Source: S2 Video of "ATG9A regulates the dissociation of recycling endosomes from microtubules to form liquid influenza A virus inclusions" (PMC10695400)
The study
The authors infect human lung epithelial cells (A549) with influenza A virus (strain PR8) and ask how the virus affects recycling endosomes, vesicles that carry the host protein Rab11a, and how these relate to the endoplasmic reticulum (ER). They use live imaging, electron tomography and depletion of host factors by siRNA.

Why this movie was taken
It is the mock-infected (no virus) control for a companion movie of infected cells. The cells are an A549 line stably expressing low levels of wild-type GFP-Rab11a (green), transfected with a plasmid encoding an mCherry-tagged ER marker (magenta); overlap of the two looks white. Imaging was at 12 h after mock infection, on a Zeiss LSM 980 AiryScan2, one frame every 2 s. Single panel; the printed clock (min:s) runs from 00:00 to 04:58. Scale bar 10 µm.

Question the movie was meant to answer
Without infection, what form does the Rab11a signal take, how does it move, and what relation, if any, does it have to the ER over time?

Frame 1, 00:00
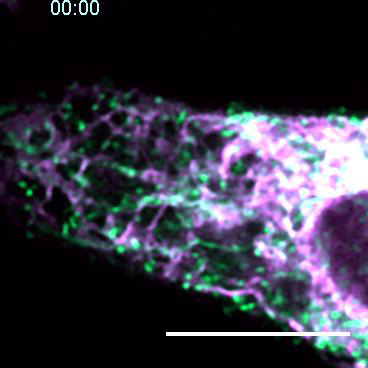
This uninfected A549 cell is running its normal recycling traffic through a cytoplasm threaded by ER. Rab11a, when GTP-bound, sits on recycling endosomes and recruits effectors that link them to motors. From other work, kinesins such as KIF13A draw them into tubules toward the cell edge, dynein binds through FIP3 (PMC9081326), and myosin Vb acts near cortical actin (PMC6328864). The ER is one continuous membrane system, dense around the nucleus and tubular toward the periphery. Influenza is known to co-opt Rab11a to carry its genome segments (PMC3120830), so this control asks how the endosomes look, move and relate to the ER without virus.

At the start, GFP-Rab11a is dispersed over many separate small puncta, about one per square micrometre in the periphery and typically 0.35 µm across, plus a few thin tubules: one about 3 µm long between nucleus and cell edge, another several micrometres long along the margin toward the cell tip. Puncta reach the cell margins, as expected for carriers serving the surface. The ER marker shows a peripheral network that thickens toward the nucleus. Even the nuclear rim carries GFP-channel signal, about two-thirds as strong as the ER marker, by spillover or diffuse protein, so pale ER alone does not show endosomes there. A single frame also cannot separate attachment from chance proximity.

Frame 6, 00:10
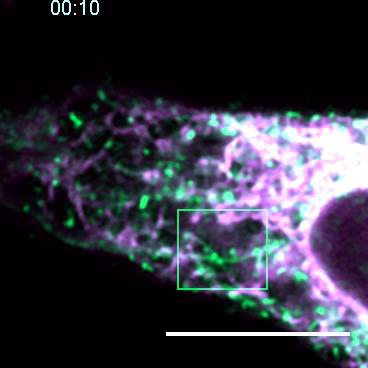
The Rab11a endosomes are remodelling and exchanging positions within seconds, as expected of active recycling carriers, and most remain small and dispersed. Only about half of the peripheral puncta have a neighbour within 0.3 µm one frame later, against just under a third by chance, so most have moved, changed shape or left the focal plane within 2 s. Short, bright rods are evident by 00:08 to 00:10; they are probably carriers elongated along their tracks or closely spaced vesicles.

The Rab11a tubule between nucleus and cell edge, now boxed by the authors, is visible through 00:08, bending and varying in length. By 00:10 bright puncta cluster along its peripheral part while a thin strand still reaches toward the nucleus. The tubule could be breaking into carriers, or vesicles could be moving onto the same microtubule; microtubules are unlabelled. A second, smooth Rab11a tubule along the margin toward the tip stays recognisable throughout, so not every tubule is this short-lived.

The ER also remodels, but more slowly: a thick arc near the nucleus persists while nearby puncta change. That suggests endosomes mostly pass the ER rather than staying bound, but a slight focus shift also alters which ER tubules and puncta are visible.

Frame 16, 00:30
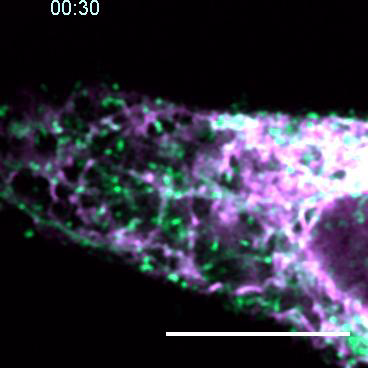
The Rab11a compartment appears to convert between tubules and small carriers along a shared path in one place, while keeping a long tubule in another. In the boxed area, a thin strand about 4 µm long is intact at 00:14 to 00:18, so the tubule had not simply broken up by 00:10, unless this is a new one. A punctum rides on it. Beads appear toward its nuclear end by 00:20, and by 00:24 a row of puncta lies along a similar line. The row is largely gone by 00:26; at 00:30 a faint strand and a few separate puncta remain. This favours tubule fission into carriers, but vesicles queuing on a microtubule would look similar.

Along the margin toward the tip, by contrast, a smooth Rab11a tubule is present throughout and spans about 9 µm at 00:24, with little ER on its outer half. A stable track along the cell edge would fit.

Nearer the cell's midline, Rab11a carriers gather in an elongated group beside the ER at 00:14 to 00:20, then thin out. The ER network itself keeps rearranging, so contacts look transient, although drifting focus limits tracking. No lasting large Rab11a clusters form in the periphery.

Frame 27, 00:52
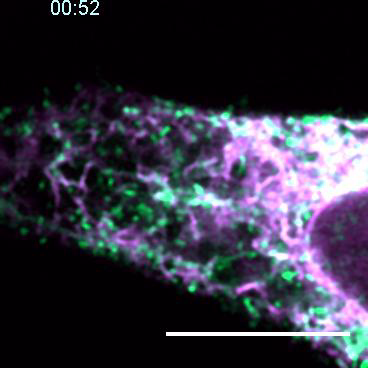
The recycling endosomes keep turning over, but they return to the same route beside the ER. Along the cell's midline, Rab11a forms a thin line at 00:34, a compact bright group at 00:38 and another at 00:44. It spreads into beads by 00:48, then shows two patches, each 1 to 2 µm long, overlapping the ER strand at 00:52. That ER strand stays recognisable throughout, as does a short tubule branching from it. This refines the earlier note: individual contacts look brief, but the meeting place lasts. Both organelles probably share a microtubule bundle here; tethering is possible, but overlap at this resolution cannot show it.

The smooth Rab11a tubule along the margin toward the tip is still there, roughly 7 µm long at 00:36, with almost no ER marker along it, and persists to about 00:52 with bright carriers collecting at its nuclear end from 00:40. This tubule thus lasts most of a minute, far longer than the carriers around it.

Nearer the nucleus, in the area boxed earlier, short Rab11a rods line up over about 2 µm at 00:40, and a thin strand is there again at 00:52. Strands thus reappear after beaded stages, fitting fission and re-forming tubules or repeated microtubule traffic.

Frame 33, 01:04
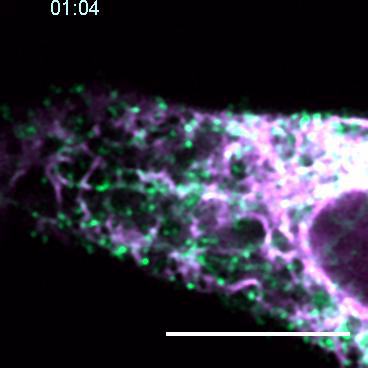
The recycling endosomes disperse from the midline meeting place while the ER strand they overlapped stays, which strengthens the view that this is a stopping point rather than a stable attachment. The two Rab11a patches draw into a near-continuous line at 00:54. By 00:58 to 01:00 much of the Rab11a lies just peripheral to the brightest ER stretch as a loose group, and this thins by 01:02. At 01:04 a faint Rab11a line with beads extends about 6 µm along the midline, with a bright elongated carrier near its peripheral end beside an ER tubule. Outward transport along a microtubule is probable, but no single carrier can be followed the whole way.

The long margin tubule fades from 00:54 to 00:58, leaving puncta; the cell tip dims at the same time, so it may have left focus rather than broken up.

Nearer the nucleus, the Rab11a strand returns at 00:54 to 00:56 and looks branched at 01:00. A bright clump about 1 µm across forms there at 01:02 and has become scattered puncta by 01:04. Uninfected carriers can therefore bunch, here for only a frame or two. ER tubules beside the nucleus meanwhile rearrange into an arch around an ER-poor space, though focus may contribute.

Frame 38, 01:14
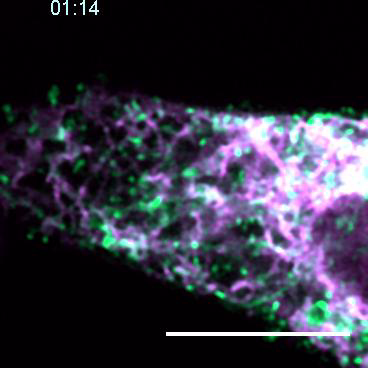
The recycling endosomes now use one long route joining the region beside the nucleus to the cell margin, probably an extension of the strand path described earlier. Rab11a forms an interrupted line there at 01:06 to 01:08, a row of beads and rods nearly 10 µm long at 01:10, and a thinner, partly branched line at 01:12. By 01:14 the row has broken up, leaving bright carriers bunched at its margin end. Delivery along a microtubule would explain this, but the direction of individual carriers cannot be read at 2 s steps. ER lies along part of the row at 01:10 to 01:12, so both organelles probably follow the same track, though tethering remains possible. By 01:14 a second, smooth Rab11a strand has appeared, curving from the region beside the nucleus to the near margin.

Beside the nucleus, Rab11a gathers into a clump that resolves by 01:14 into a ring about 1 µm across, either an enlarged endosome or vesicles around a small space. The midline ER strand shortens and the earlier arch is lost, but the nuclear rim blurs too, so a focus shift may contribute.

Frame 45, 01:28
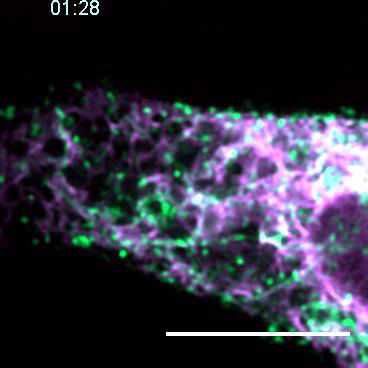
Rab11a endosomes regroup beside the midline ER without settling into a fixed cluster. At 01:16 Rab11a forms a diffuse band about 4 µm long with a bright centre. By 01:18 to 01:20 it has resolved into separate puncta, some grouped in rosettes. Puncta bunch again at 01:24, and by 01:26 to 01:28 Rab11a outlines a ring 1.5 to 2 µm across. Tubule fission followed by vesicle gathering would explain this sequence; the ring could be an enlarged endosome or carriers around an unlabelled organelle. A short ER segment next to the group persists throughout, so the carriers rearrange faster than their ER neighbour.

Closer to the margin, a straight, beaded Rab11a line several micrometres long is visible at 01:24 to 01:28, partly along ER and partly crossing an ER-poor space. That favours a microtubule track over continuous ER tethering. Nearer the nucleus, the curved strand to the near margin keeps its course from 01:18 to 01:28, sometimes beaded. Beside the nucleus, ring-like Rab11a groupings recur through 01:28, so individual arrangements change but bunching there lasts.

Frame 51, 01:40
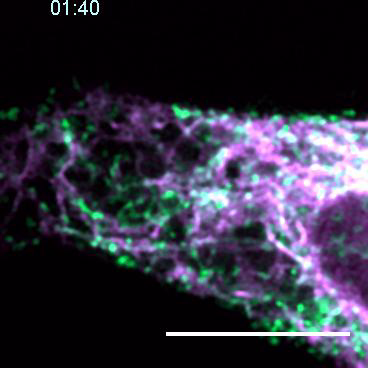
The recycling endosomes keep changing shape around a lasting centre, while the ER beside them moves less. The midline Rab11a ring is still open at 01:30, closes into a clump at 01:32, reopens with rod-like sides at 01:34 to 01:36, and gives way to near-parallel rods at 01:38. By 01:40 Rab11a forms a mesh of fine, curved tubules 2 to 3 µm across in an ER-poor space, with a small ring at its nuclear side. Tubules and vesicles repeatedly rearranging around an unlabelled organelle would fit better than one stable enlarged endosome, though a tubular endosome turning through the focal plane could look similar.

Between the nucleus and the near margin, the smooth curved Rab11a strand, 6 to 7 µm long at 01:32, keeps its course through 01:38 and is patchy at 01:40. It has outlasted many of the carriers around it and runs partly with ER, fitting a stable track.

Just nuclear to the mesh, Rab11a overlaps an ER junction throughout, condensing into a bright band at 01:38 and breaking into puncta by 01:40. That site probably combines frequent arrivals with some docking; overlap alone cannot distinguish them. The clump beside the nucleus persists to 01:40 with changing form.

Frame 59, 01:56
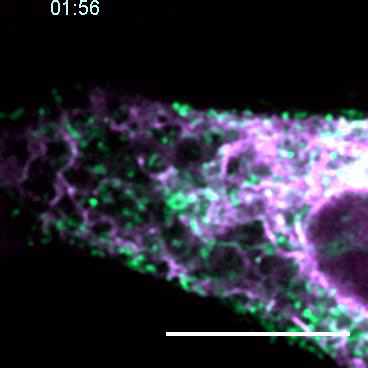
The recycling endosomes go from a tubular to a vesicular state just peripheral to the midline ER. The Rab11a mesh seen at 01:40 is still made of curved, near-parallel strands at 01:42, is beaded by 01:46, and has given way to mostly separate puncta by 01:54 to 01:56. Fission of tubules into carriers that then disperse would explain this, though tubules leaving focus could contribute. The curved strand near the margin is last clear at 01:42.

At the neighbouring ER junction, Rab11a stays but changes form: a band through 01:48, a loop reaching toward the ER-poor space at 01:50, and a clump at 01:54 that becomes a ring about 1 µm across by 01:56. Rab11a thus stays concentrated there while its shape changes, fitting continual exchange with some docking.

Across the ER-poor space nearer the nucleus, a thin Rab11a strand 3 to 4 µm long recurs from 01:42 to 01:56, beaded at 01:46. ER marker overlaps it only in places, so a shared microtubule remains likelier than continuous ER tethering. At the margin, a bright Rab11a body builds up from about 01:44 and is well established by 01:54.

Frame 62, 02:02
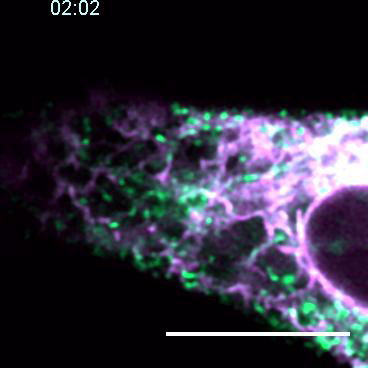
The Rab11a tubule crossing the ER-poor space appears to lengthen and then shorten toward the nucleus within seconds. It spans 3 to 4 µm at 01:56, reaches about 5 to 6 µm toward the margin at 01:58 as a smooth strand with a shorter one beside its nuclear end, fades at its margin end by 02:00, and is 1 to 2 µm long at 02:02. No row of beads replaces it, so fission is not seen here. Retraction along a microtubule would fit, but the nuclear rim sharpens while the cell tip loses nearly half its brightness, so the outer part may simply have left focus. The strand at 01:58 has no ER marker along it above its surroundings, which again argues against continuous ER tethering.

The tubule's nuclear end stays near a Rab11a body nestled in an ER loop throughout. This suggests a longer-lived association, perhaps docking, and ER marker partly overlaps the remaining strand. At the midline, the Rab11a ring opens into a clump by 01:58 and a lacy group by 02:02, still beside the ER.

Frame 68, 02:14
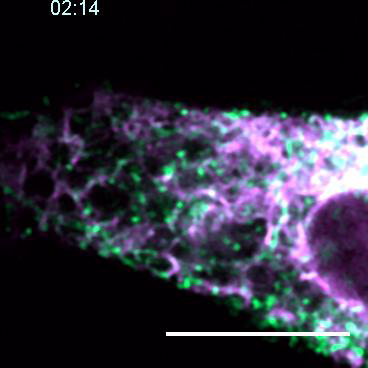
The recycling endosomes change shape most where they lie against ER beside the nucleus, which supports a longer-lived association there. The Rab11a body in the ER loop stays compact through 02:06, looks ring-like at 02:08 and lengthens from 02:10. By 02:12 to 02:14 Rab11a forms a beaded line about 3 µm long between near-parallel ER tubules. Tubulation of a docked endosome along a microtubule would explain this, though carriers arriving in single file would look similar. The strand that had shortened across the ER-poor space stays about 2 µm long, with ER overlap, through 02:10.

At the midline, a Rab11a ring opens at 02:04 and has dispersed by 02:06, while the ER strand beside it persists. Near the margin close to the nucleus, a bright Rab11a body, probably the same one, shifts about 1.6 µm outward from 02:04 to 02:12, roughly 0.2 µm/s and slow for sustained motor transport. Several smaller puncta replace it at 02:14, suggesting fission, although the blurred nuclear rim leaves a focus shift possible. Farther along the margin, the bright body established by 01:54 stays within about 0.5 µm of its place for the whole interval, so carriers can also be held.

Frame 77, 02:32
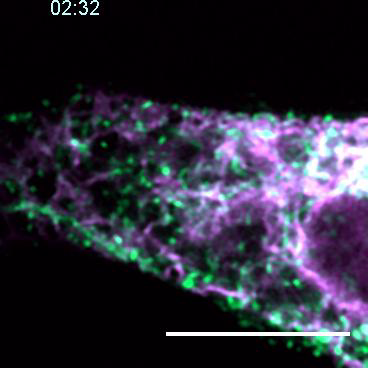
The recycling endosomes combine fast traffic with at least one longer stay. At the cell margin, the bright Rab11a body, probably the same one or a continually refilled site, is still at the peripheral end of an ER tubule at 02:32, brightest around 02:28 to 02:32, while most nearby puncta change. It has now held its place for nearly 40 s. This strengthens the case for some docking in uninfected cells, although cortical actin capture could also hold it there.

Across the ER-poor space, a Rab11a strand about 5 to 6 µm long is back at 02:18, fades by 02:22, returns by 02:28 and is replaced by scattered puncta by 02:32. Fission, or carriers sharing a microtubule, would fit. Beside the nucleus, the beaded Rab11a line becomes a loop by 02:20 and a compact body in an ER fork at 02:26 to 02:28; by 02:30 it draws out into a smooth line 3 to 4 µm long beside the nuclear rim. A docked endosome forming a tubule along a microtubule passing the nucleus would explain this.

By 02:32 Rab11a lines the margin toward the cell tip for about 7 µm, where a smooth tubule ran in the first minute, probably along a lasting cortical track, though the tip also comes into better focus.

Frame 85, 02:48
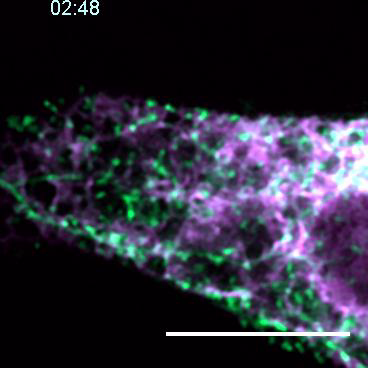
The recycling endosomes again form a long tubule between nucleus and margin, on the route used earlier. By 02:40 a thin, nearly straight Rab11a strand crosses the ER-poor space. It stays recognisable for at least 6 s and spans about 6 µm, with its nuclear end near an ER fork beside the nuclear rim and no ER marker along it above its surroundings. At its outer end it meets the Rab11a line along the margin, giving a route of about 16 µm from nucleus to tip. A bright rod lies on it at 02:44, another meets it at 02:46, and by 02:48 rods and beads line its peripheral half. Fission beginning at the outer end would explain this, but so would carriers arriving on the same microtubule. The Rab11a line beside the nuclear rim also persists, to at least 02:42.

The Rab11a body at the end of the marginal ER tubule stays until 02:46, then dims, a dwell of about 50 s. The line along the margin toward the tip also lasts, supporting a cortical track. In contrast, Rab11a regroups into a ring and then a clump in an ER-free gap near the midline, so bunching does not require extensive ER contact.

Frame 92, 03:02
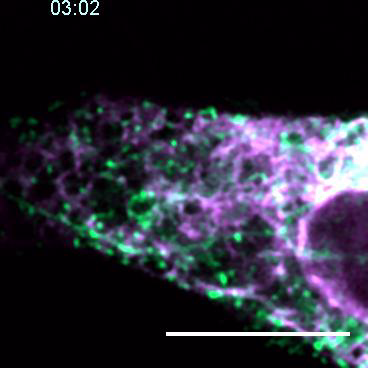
The recycling endosomes keep the long route beside the nucleus in use, alternating between a smooth tubule and beads on it. The Rab11a strand is still continuous at 02:50, with rods along it, so the beads at 02:48 did not mark its complete breakup. It is a row of beads and puncta by 02:56, but a thin strand about 6 µm long is back at 02:58. By 03:00 a bright punctum sits on its nuclear half. Such rapid return weakens complete fission; carriers riding a persistent tubule or its microtubule fit better. The strand's nuclear half bends toward the midline by 03:02. Little ER marker follows it, again favouring a track over continuous ER tethering. A faint strand also passes over or under the nucleus.

At the midline, Rab11a forms a ring at 02:52 to 02:54 that is clear again, about 1.5 µm across, from 02:58 to 03:02. A thin, straight Rab11a strand about 5 µm long runs from near the cell tip to the ring from 02:52 to 02:58. A tubule drawn out of an enlarged endosome would explain this pairing, though a carrier track passing an unlabelled organelle would look similar. The Rab11a line toward the tip fades as the nuclear rim sharpens, so focus may explain that loss.

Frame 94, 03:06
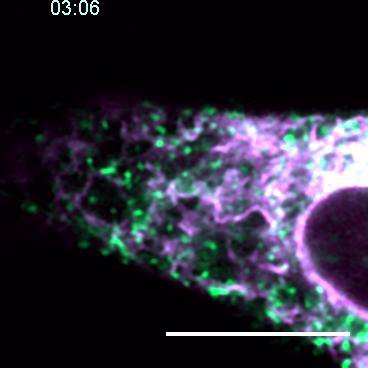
The recycling endosomes near the midline lose their ring outline, while a Rab11a body on the marginal ER holds its place. The midline ring is broken into bright puncta around a dimmer centre at 03:04, and a short column of puncta remains by 03:06. Vesicles dispersing from around another organelle or fragmentation of an enlarged endosome could each explain this, but so could defocus: the nuclear rim sharpens and the tip loses about a third of its brightness from 03:02 to 03:06.

At the margin, a bright Rab11a body sits at the peripheral end of an ER tubule and lengthens to 1 to 1.5 µm along the edge by 03:06. It lies nearly 2 µm nearer the nucleus than the body that faded at 02:50, so this is a new occupant of the ER tubule's end rather than the same fixed spot. Docking, cortical capture or repeated arrivals could each explain this.

ER remodelling is also fast. A straight tubule beside the nucleus at 03:04 is no longer evident at 03:06, when a wavy tubule arches over the ER-poor space. Little Rab11a lies on that arch, so ER tubules need not carry endosomes. The long Rab11a strand is lost by 03:04, perhaps partly through defocus.

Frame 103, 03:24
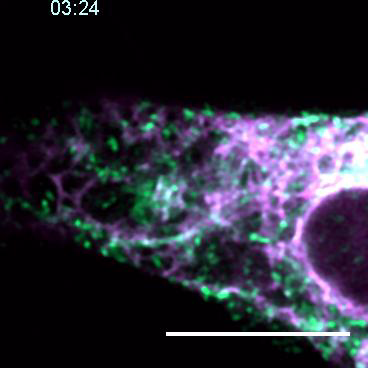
The recycling endosomes form a new long strand that, unlike most earlier ones, runs together with ER for much of its length. Rab11a rods line up between the marginal ER and a midline ER junction at 03:18 to 03:20. By 03:24 Rab11a and the ER marker overlap along a smooth, curved strand about 6 µm long, with ER marker well above its surroundings on most of it. Both membranes extending along one microtubule would explain this. Direct linkage is also possible: in HeLa cells, tubules carrying the Rab11 partner WDR44 align closely with ER by binding VAPA and VAPB (PMC7199855). Overlap alone cannot show it here.

The wavy ER arch nearby holds its shape through 03:14, then fades and is lost by 03:18, through remodelling or defocus.

At the midline, a Rab11a ring is back in the same place at 03:14, is clear and about 1.3 µm across at 03:18 to 03:20, and looks diffuse by 03:24. Its return suggests that the ring's centre persisted while its outline came and went. The adjacent Rab11a patch overlapping ER persists with changing form. The bright marginal body stays compact through 03:12, lengthens at 03:14 and divides into rods by 03:16, consistent with fission or new arrivals.

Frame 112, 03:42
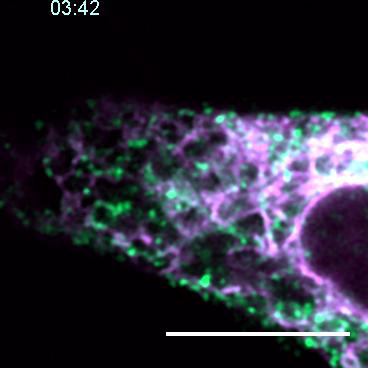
The recycling endosomes share a path with ER for longer here than in most earlier episodes, then both membranes leave it. The joint Rab11a and ER strand stays recognisable until about 03:32 and partly to 03:38, when a thin Rab11a strand also runs from its midline junction toward ER beside the nucleus. By 03:40 the strand is gone and the ER there forms curved tubules around small ER-poor spaces. Loss of both together suggests shared microtubule support or linked membranes, though defocus could remove both at once. Beside the nuclear rim, a smooth Rab11a line 2 to 3 µm long at 03:26 to 03:30 carries no ER above its surroundings.

At the midline, the Rab11a ring reappears at 03:26 and 03:30 and is a clump at 03:32 to 03:34. From 03:36 a ring about 1.1 µm across lies nearly 2 µm toward the tip, with a bright rod projecting from it at 03:38, and it is still there at 03:42. The same body moving is possible, but the clump interrupts the view. A rod on a rounded body fits a carrier leaving or joining an enlarged endosome.

At the margin, a bright Rab11a body again occupies the peripheral end of the lasting ER tubule. It extends inward at 03:38 to 03:40 and is shorter at 03:42, fitting repeated arrivals with docking or cortical capture.

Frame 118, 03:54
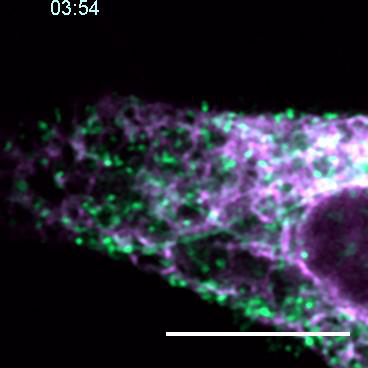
The recycling endosomes rebuild the long tubule through the same ER junction, so the strand lost at 03:40 had not permanently given up this route. From 03:44 to 03:48 a thin Rab11a strand, about 2.5 µm long, joins the junction to ER beside the nucleus, and a short rod lies on its marginal side. By 03:50 Rab11a forms a nearly straight strand about 4.5 µm long from the junction toward the margin, while the nuclear half fades. By 03:54 a faint strand runs on both sides, with ER marker along parts of it. Motor-driven outward extension, perhaps by joining the rod, would explain this; the junction may be where microtubules and ER meet. The nuclear rim blurs by 03:54, so focus contributes to late differences.

The Rab11a ring toward the tip stays in place through 03:54, about 1.1 µm across around a dark centre, with bright carriers lined up on its midline side and little ER on it. Its steady size fits one round body with Rab11a on its surface. The diffuse midline patch on ER gains bright bodies at 03:50, shows a small ring at 03:52 and is diffuse again by 03:54. The bright marginal body gives way to several smaller ones by 03:54.

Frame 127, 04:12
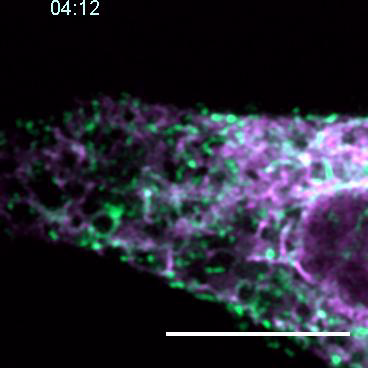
The recycling endosomes break the long strand into beads more gradually here, over about 15 s. Rab11a is clearest as a continuous strand along the ER-poor space at 03:58, faint at 04:00, a beaded strand at 04:06 to 04:08, and gone by 04:12, leaving scattered puncta and a short rod about 1 µm long. This sequence fits tubule fission, though carriers sharing a microtubule would look similar. The short ER tubule linking the strand's outer end to the margin persists throughout, so it does not by itself hold Rab11a there.

Toward the cell tip, the Rab11a ring around a round dark space about 1 µm across remains, now in place for over 30 s. From 04:02 its Rab11a becomes lopsided: a bright clump grows on the midline side, compact by 04:06, while the rest of the rim dims. Carriers collecting against an unlabelled organelle, or a swollen endosome with Rab11a concentrated on one side, perhaps where carriers bud, are both possible.

Beside the nucleus, ER briefly forms near-parallel tubules at 04:08, and a compact Rab11a body occupies the ER fork at 04:10 to 04:12, again suggesting repeated arrivals there.

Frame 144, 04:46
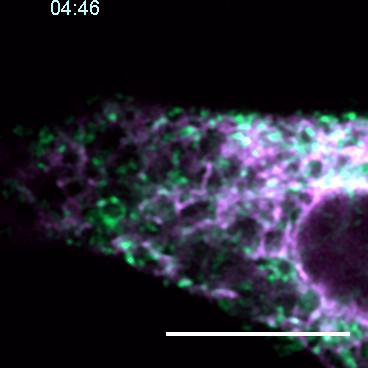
The recycling endosomes keep a gathering place toward the cell tip, now for about 70 s since the ring appeared there, while the Rab11a on it redistributes. The one-sided clump stays bright at 04:18, becomes a looser group by 04:22 to 04:24, opens into a ring around a dark centre by 04:26 to 04:34, bunches on one side again at 04:38 to 04:40 and is a beaded ring 1 to 1.5 µm across at 04:46. The dark centre is visible in most frames and keeps a similar size, so one round body with uneven Rab11a is as likely as carriers clustering around an unlabelled organelle. Little ER marker overlaps it, so lasting gatherings do not need extensive ER contact.

Near the nucleus, the Rab11a body leaves the ER fork by 04:18, and a lacy group lies just beside the fork at 04:46. The fork itself remodels into near-parallel tubules by 04:40. Another ER tubule, 1 to 2 µm long near the midline, is clear at 04:40 to 04:46 with almost no Rab11a on it.

A faint Rab11a strand crosses the ER-poor space at 04:34 but is gone by 04:40, again a brief use of that route. The nuclear rim sharpens and the tip dims by 04:46, so focus contributes to some losses.

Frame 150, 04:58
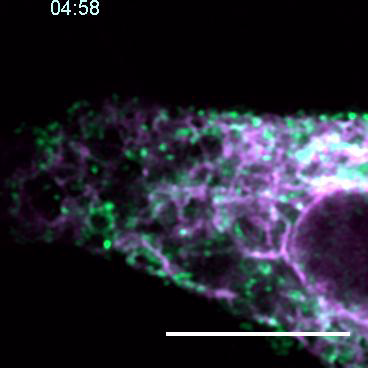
The recycling endosomes end the movie as they began, mostly small, dispersed and changing shape within seconds, while some gathering sites and routes outlast the carriers. Toward the cell tip, the Rab11a ring condenses by 04:50, looks diffuse at 04:54 and is an open ring again by 04:56 to 04:58. That site has now lasted about 80 s with little ER overlap; its recurring dark centre fits a single rounded body, either an enlarged endosome or an organelle that carriers visit.

Near the opposite margin, Rab11a forms a beaded rod about 2.5 µm long at 04:50, separate short rods by 04:52 and scattered puncta by 04:58, consistent with tubule fission and dispersal along a microtubule. At the near margin, Rab11a overlaps an ER tubule at 04:52 to 04:54, then runs beside it by 04:58. The ER tubule extending from the nuclear rim persists from 04:50 with little Rab11a.

Across this control, Rab11a gathers and disperses repeatedly, and the ER pattern persists longer than the Rab11a pattern. Its ER contacts are mostly brief, with a few recurrent sites, although overlap cannot prove tethering.

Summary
In this uninfected A549 cell, Rab11a recycling endosomes work as a dispersed, fast-changing carrier population moving through a continuously remodelling ER. From other work, kinesins such as KIF13A draw Rab11a-positive endosomes into tubules reaching from the nuclear region to the cell cortex (PMC9081326), and myosin Vb acts with Rab11a in delivery to the plasma membrane (PMC6328864); tracks, motors and cargo are unlabelled here. Rab11a starts (00:00) and ends (04:58) mostly as small puncta and short rods that reach the cell margins. Strands several micrometres long form and vanish on recurring routes between nucleus and margin (00:14, 01:10, 01:58, 02:18, 02:44, 02:58, 03:50), often alternating with beads; fission, retraction or carriers on a microtubule could each explain this. Other tubules last longer: one along the margin toward the tip, about 9 µm long, persists from the start to about 00:52, and a curved one near the nucleus from about 01:14 to 01:42. Rab11a also forms rings and clumps, near the midline (01:28, 02:52 to 03:30) and toward the tip (03:36 to 04:58). The ER rearranges more slowly than Rab11a. Focus drift, evident at the nuclear rim and tip, makes some appearances and losses uncertain.

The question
The movie answers this partly. Form is clear: without infection, Rab11a is mostly dispersed puncta about 0.35 µm across, with rods, tubules and a few gatherings of 1 to 3 µm that keep changing shape. Movement is rapid: after 2 s only about half the peripheral puncta have a neighbour within 0.3 µm, against just under a third by chance. Aligned strands and beads suggest track-based transport, but 2 s steps rarely allow one carrier to be followed, so typical speed and direction remain unknown. The ER relation is mixed. The Rab11a pattern is almost wholly renewed within 20 s while part of the ER pattern remains, so lasting attachment is not the rule; some sites recur, and one strand runs with ER (03:24 to about 03:36), whereas others carry almost no ER (01:58, 02:44, 02:58). The GFP channel also shows the ER itself at about two-thirds of the marker's brightness, so overlap is overstated and cannot prove tethering. The companion infected cell shows larger Rab11a bodies, often over 1 µm, that hold their pattern longer, but one cell of each cannot define the effect of infection.

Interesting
1. A Rab11a ring 1 to 1.5 µm across stays near the tip for about 80 s (03:36 to 04:58) with little ER, while Rab11a bunches on one side or the other; an earlier midline ring is joined by a straight strand about 5 µm long (02:52 to 02:58). An enlarged endosome giving off tubules, or carriers around another organelle, could explain this. The rings are clear; their identity is uncertain. Lysosome, lipid-droplet and early-endosome markers, or correlative electron tomography, would test this.

2. Some Rab11a tubules last 30 to 50 s (margin, 00:00 to 00:52; beside the nucleus, 01:14 to 01:42), and others reappear on the same routes after beading (02:44 to 02:58, 03:44 to 03:54). Persistent microtubules may guide them. I am confident of the persistence, less of the mechanism. Labelled microtubules with faster volumetric imaging, then acute nocodazole or KIF13A inhibition, would test it.

3. A marginal site at the end of an ER tubule holds bright Rab11a for about 50 s (01:54 to 02:46); later bodies sit at the end of the ER tubule but 1 to 2 µm away (03:02 to 03:50). This could be ER docking, cortical capture or an exocytic site, and may be successive carriers. Photoactivatable Rab11a, TIRF imaging of cargo fusion, and myosin V or ER-tether depletion could separate these.

